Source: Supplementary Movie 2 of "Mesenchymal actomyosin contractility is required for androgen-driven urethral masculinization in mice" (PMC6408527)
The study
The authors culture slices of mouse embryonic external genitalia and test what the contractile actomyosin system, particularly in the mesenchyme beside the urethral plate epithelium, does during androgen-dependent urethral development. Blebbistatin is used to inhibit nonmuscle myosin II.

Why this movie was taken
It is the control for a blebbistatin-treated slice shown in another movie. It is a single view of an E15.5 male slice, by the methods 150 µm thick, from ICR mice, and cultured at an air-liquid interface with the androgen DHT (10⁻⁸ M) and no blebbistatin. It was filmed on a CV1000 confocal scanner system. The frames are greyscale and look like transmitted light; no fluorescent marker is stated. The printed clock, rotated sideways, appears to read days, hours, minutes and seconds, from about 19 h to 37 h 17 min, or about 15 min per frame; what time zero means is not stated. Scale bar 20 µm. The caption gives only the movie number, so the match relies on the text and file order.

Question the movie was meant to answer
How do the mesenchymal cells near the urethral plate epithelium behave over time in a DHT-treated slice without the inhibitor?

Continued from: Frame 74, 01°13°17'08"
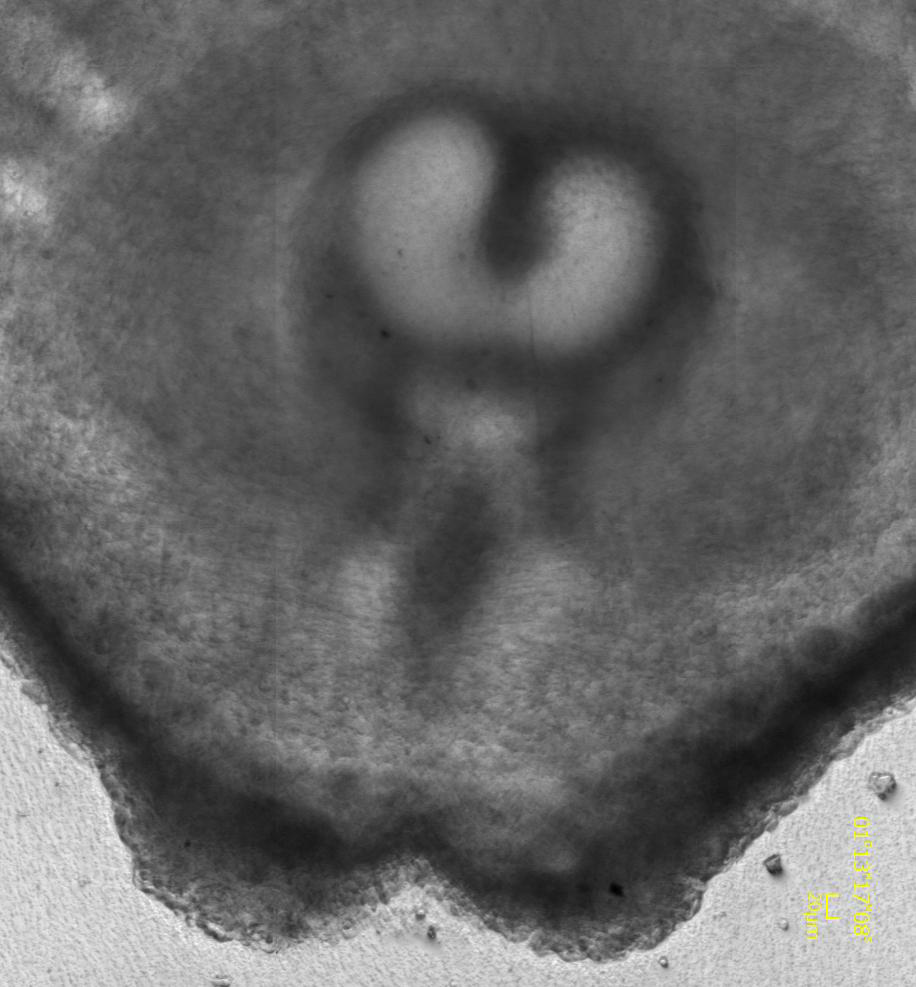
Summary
In the male genital tubercle, other work shows that androgen makes mesenchyme migrate to the midline urethral plate and condense there (PMC10472535). Here that movement is visible over about 18 hours. From the first hours, mesenchyme on both sides streamed toward the ventral midline at about 4–5 µm/h and turned deep within the pale wedge at nearly 4 µm/h. The flow slowed steadily from about 26–29 h and was 1–2 µm/h by 36–37¼ h. Tissue midway out on each flank travelled roughly 65 µm on the larger-lobe side and 75 µm on the other. Where the streams met, a dense core appeared by 21½–24 h, darkened throughout, tilted toward the larger lobe and ended as a compact oval about 70–80 µm across. The epithelium beside the notch moved only a few micrometres and the clear lobes stayed open, so this was mesenchymal convergence and condensation, not collapse of the slice. Other E15.5 slices likewise show medial migration of a labelled mesenchymal population as the urethra closes (PMC11623300).

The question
Largely yes. With DHT and no inhibitor, mesenchyme near the urethral region moves collectively toward the midline from both sides, then deep, and accumulates there. Playing the first ten hours shows it best, because still frames hours apart hide the flow. Cell-sized grains can be followed between frames, and a tracked movie from this study, apparently of the same field, marks cells moving inward on one side. In the companion blebbistatin slice, tissue on the two sides moved under about 12 µm over the same hours, without opposed convergence, which supports a need for myosin II. That is one slice of each, cut at different levels. The movie shows neither actin nor myosin, cannot separate active migration from tissue being pulled, and cannot test DHT dependence without a no-DHT control. Without a marker, the core could include epithelium.

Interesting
First, the mesenchyme turns deep at the midline, moving about 50 µm toward the bright apical patch, while more tissue seems to arrive than leaves. The core probably thickens out of the plane, perhaps filling the space between urethra and surface. I am confident in the flow, less so in the thickening. Three-dimensional imaging with labelled nuclei and E-cadherin would test it.

Second, the mesenchyme shears past a nearly still ventral epithelium, and the lateral surface stops drawing in, after roughly 20 µm, by about 29 h although convergence continues. General compaction therefore explains only part of the movement. Laser cuts at the midline and laterally would show where tension is generated.

Third, the clear lobes become a more symmetrical horseshoe. The smaller one shifts about 20 µm dorsally, mostly by 29 h, and their area falls by about an eighth. A slice from the same study has similar lobes dorsal to its urethral plate, so they are probably corporal rudiments reshaped by surrounding tissue. I am fairly sure of the shape change, less so of the identity. Staining for corporal and urethral markers would settle it.

